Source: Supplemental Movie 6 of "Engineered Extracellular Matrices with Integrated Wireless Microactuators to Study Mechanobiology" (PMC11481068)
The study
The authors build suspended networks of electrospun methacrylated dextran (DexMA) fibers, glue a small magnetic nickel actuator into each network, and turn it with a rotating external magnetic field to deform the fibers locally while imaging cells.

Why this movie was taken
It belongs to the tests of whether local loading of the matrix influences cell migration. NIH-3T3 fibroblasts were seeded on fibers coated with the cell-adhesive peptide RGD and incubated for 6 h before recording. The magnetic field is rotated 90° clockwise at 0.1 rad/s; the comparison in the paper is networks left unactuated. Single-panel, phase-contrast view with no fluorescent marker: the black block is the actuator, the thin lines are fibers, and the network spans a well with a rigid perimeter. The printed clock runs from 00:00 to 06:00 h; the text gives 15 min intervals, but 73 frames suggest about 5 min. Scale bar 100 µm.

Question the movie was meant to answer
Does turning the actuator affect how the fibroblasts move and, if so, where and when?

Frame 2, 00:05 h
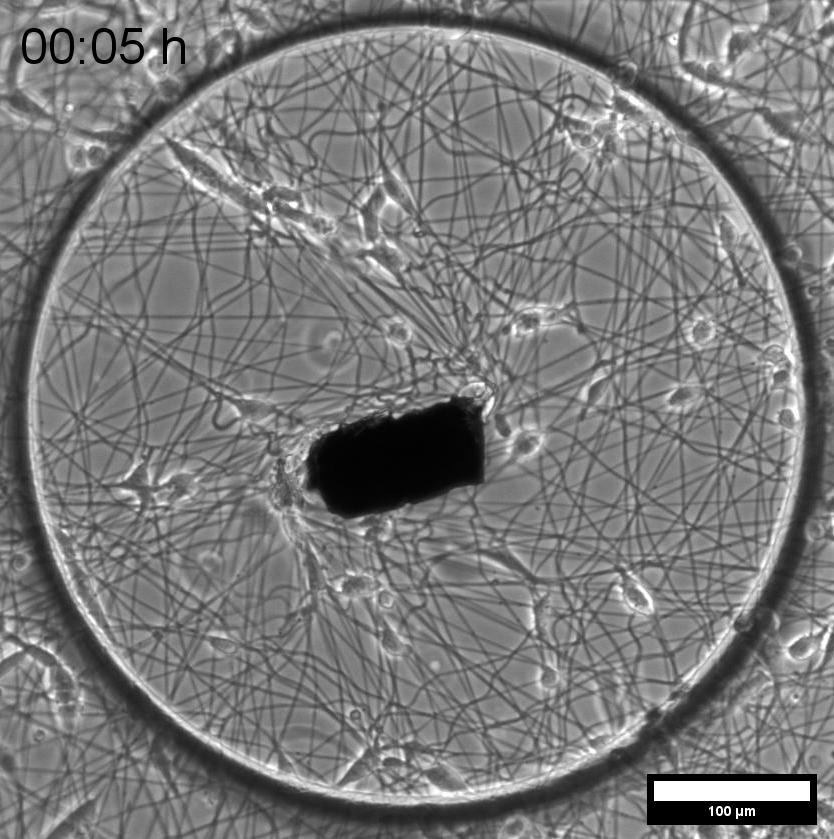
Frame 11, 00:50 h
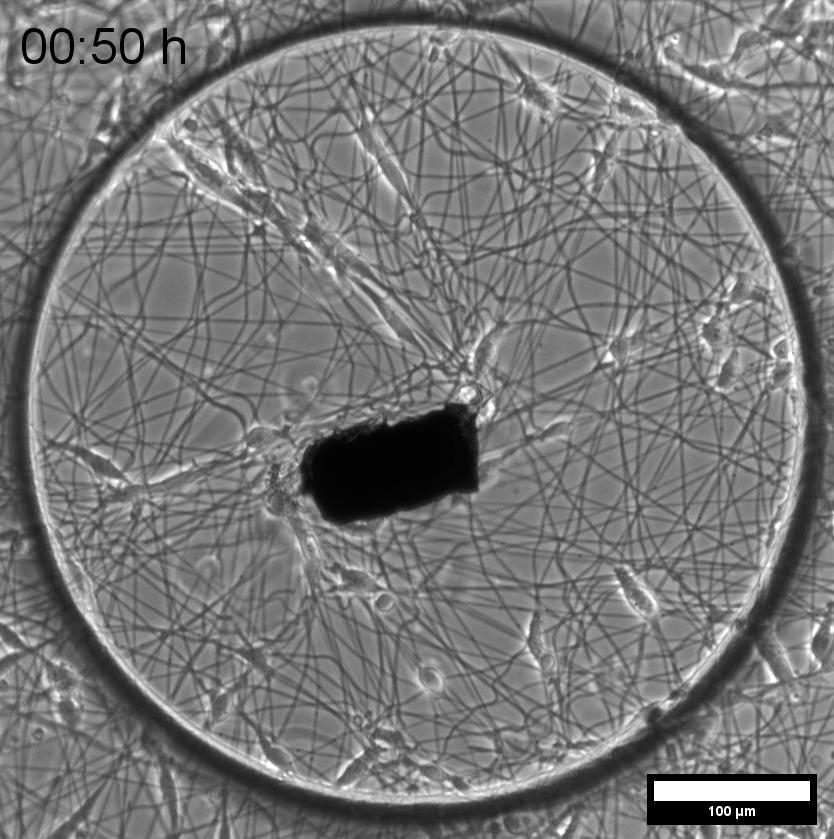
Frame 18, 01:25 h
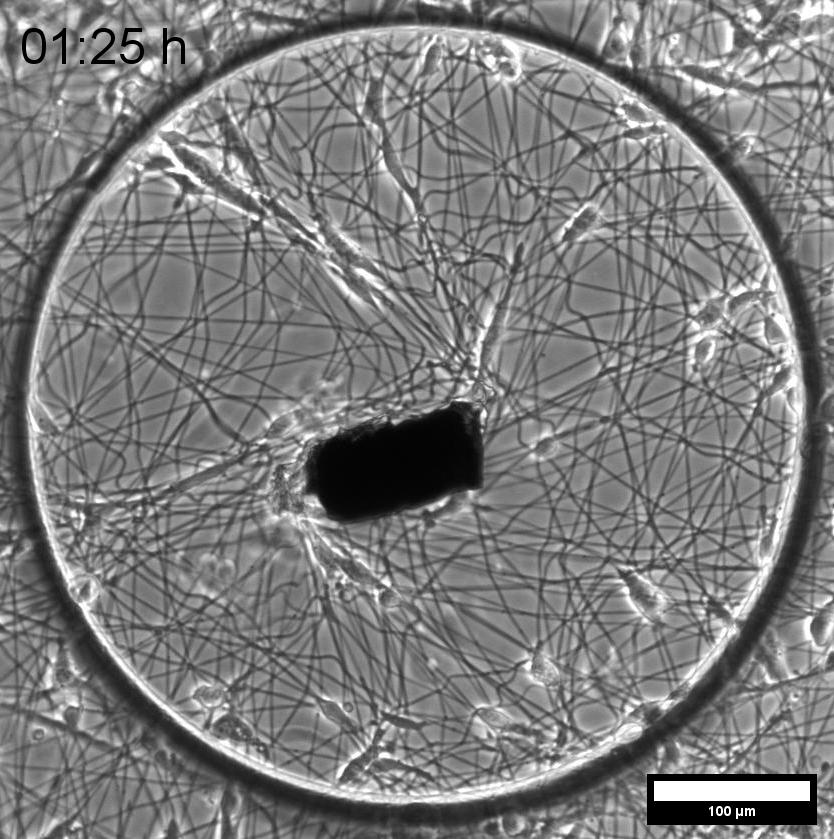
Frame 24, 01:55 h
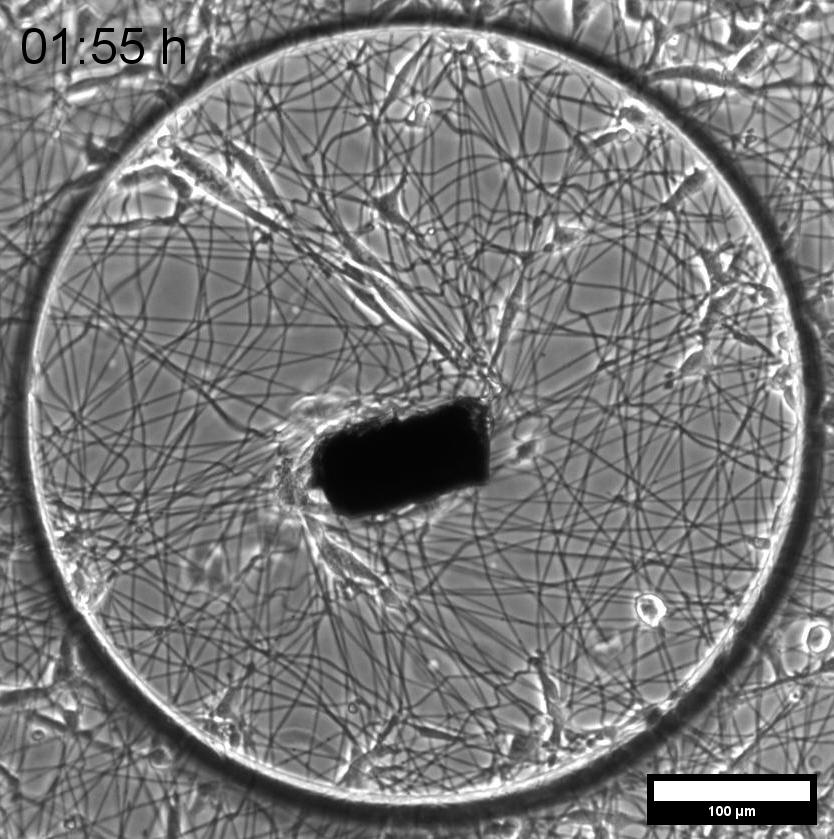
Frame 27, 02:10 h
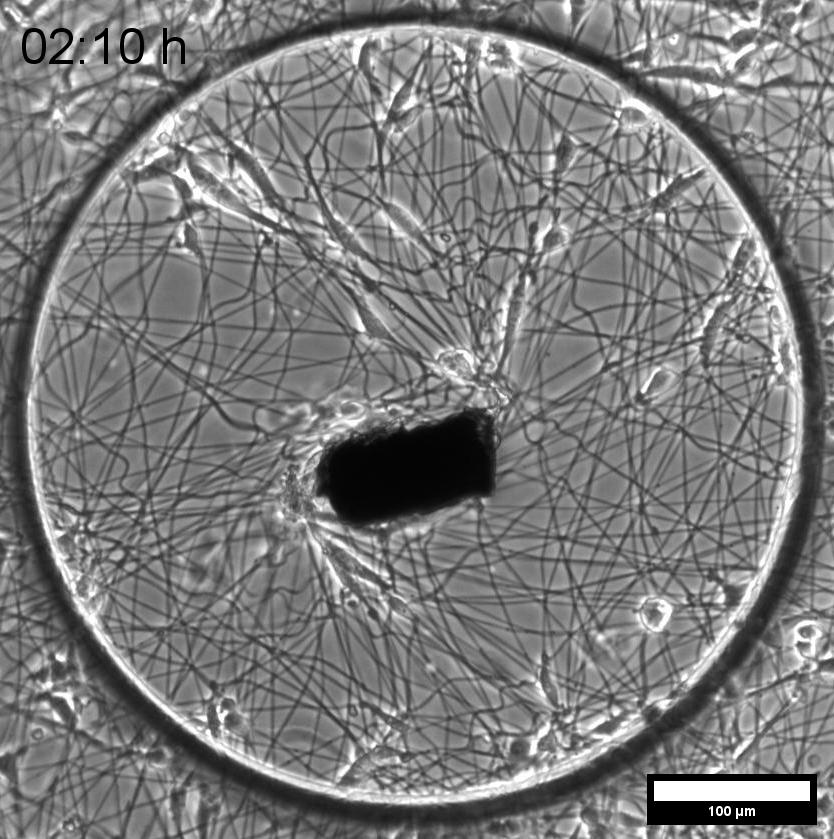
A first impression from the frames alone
The block creeps on in the turned direction although the two cell-laden tracks pull as a couple against the turn. Frames and notes: after turning about 75°, the block's angle changes only about 4° more, while its center wanders by several micrometres. The bundle pulls the swept end toward the rim cluster, and the fan pulls the opposite end roughly the other way, so fiber elasticity and traction on both should rotate the block back. Inference: the field clamps angle much more than position, so translation would report the force balance and the small further rotation would report yielding fibers, slipping fiber junctions or changing cell tension. The background treats the block only as a driver, but here it may serve as a two-channel sensor.

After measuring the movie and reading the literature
Held magnet stays put, then turns slightly late
In one film, a magnetic block held against stretched, cell-covered fibers wandered by more than ten micrometres but showed no net turning for about five hours, then turned about 4 degrees further the same way in the last hour, for a reason the film does not settle.

The test that would decide the cause, a cell-free network held at the turned angle for hours, does not exist among these films. What follows rests on one block in one well, and on one late event.

The block is a magnet glued into a suspended fiber net. Turning the field by 90° swings it about 75°; stretched fibers hold it short. The first reader saw a further 4° over six hours, against two cell-laden tracks, and proposed creep and a two-channel sensor.

The end-to-end change is seen. Registration gives -4.5°, edge fits agree in direction and size, synthetic rotations are recovered, and the well rotated by less than 0.2°. Creep is the wrong word. For five hours the angle has no trend (+0.01±0.05° per hour), only reversals of one to two degrees. Nearly all the net turn comes after about 04:55 h, at almost 4° per hour. The centre wanders about 20 µm on each axis.

Unturned Movie 5 has the same quiet angle (range 1.8°) and loose position, so this behaviour appears in 2 of 2 long cell-seeded films and needs no turn. The authors state it: cells pull the actuator off axis, the field restores it, and it occasionally translates with the fibers. The paper therefore does not treat the block only as a driver. The opposed fans are in its stress map; their torque in this film was not measured.

What remains is the late turn. The swept end slides right with almost no vertical movement while the fan-side end rises nearly 7 µm. If the field axis is 90° from the start, the opposing torque fell by about a quarter (assumed law). Loss of pull from the lower fan would fit, and cells there round up in the same interval; such cells on such fibers can release stored tension. But the rounding is clearest two frames after the turn begins, and similar rounded cells sat in the fan at frames 40-50 while the block went slightly backward. A rough rounding score did not predict turning. A late slip of fiber contacts, new pull from the right-hand tracks, or a large ordinary swing cut off by the film's end fit about as well.

Verdict: a real, modest, single change that the paper does not plot, of a kind its authors already describe. The mechanism is untested. The sensor idea is uncalibrated, and angle and position are not clean separate channels.

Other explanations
Causes of the late turn:
1. Late fiber or junction slip, about 30%. For: the paper saw fibers occasionally slide at contacts. Against: steady passive creep should be fastest first, and none is seen for 5 h; a sudden slip is not excluded. No cell-free hold to test it; fiber-patch tracking was too noisy.
2. New cell pull in the forward sense, about 25%. For: right-hand tracks hold elongated cells from about frame 58-62 and the block moves right; something could also pull the fan end up. Against: the swept end hardly moves vertically, and a sideways pull has a small lever arm.
3. An unusually large excursion of the ordinary force wander, about 15%. For: angle also swung up to 1.9° in earlier 55-min windows, and the film ends before any return could be seen. Against: twice that size and sustained for 11 frames.
4. Field or stage drift, about 4%: rotary stage resolution 0.02°, well not rotated, but field angle not recorded.
5. Segmentation, focus or tilt, about 1%.

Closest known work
Nearest: PMC11481068 (source, opened): same platform; orientation restored and block translating with fibers under cell pull; unturned, no time course. Left as new: only the quantified 5 h plateau and one late ~4° further turn of a turned block. PMC6414652 (opened, passages): NIH3T3 on DexMA fibers store elastic energy and trailing-adhesion failure gives sudden recoil; no actuator. PMC8076128 (opened, passages): magnetic probes report fibroblast softening then stiffening of collagen over 32-72 h; applied probing forces, 3D collagen, days. PMC13383150 (abstract only): pillar rotation used to measure cell force; different device. PMC9911700 (abstract only): contraction and rheology of microtissues. Searches in checks found no report of a late further turn of an embedded block under a held field.

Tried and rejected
Continuous creep: rejected, flat for 5 h. Clean two-channel reading: not supported; before 5 h, angle correlates about -0.4 with both axes, and a shift of about 9 µm upward at frames 43-46 came with a backward angle change of about 1°. Rounding of fan cells as the trigger: weakened by frames 40-50. Fiber-patch tracking for slack in the fan: implausible jumps near cells, no conclusion. Movies 2 and 3 as no-cell creep controls: too short (the last second or so of Movie 2 is flat at 6.1°). Movie 8 as a turned, cell-seeded case: crop without block, 30 s.

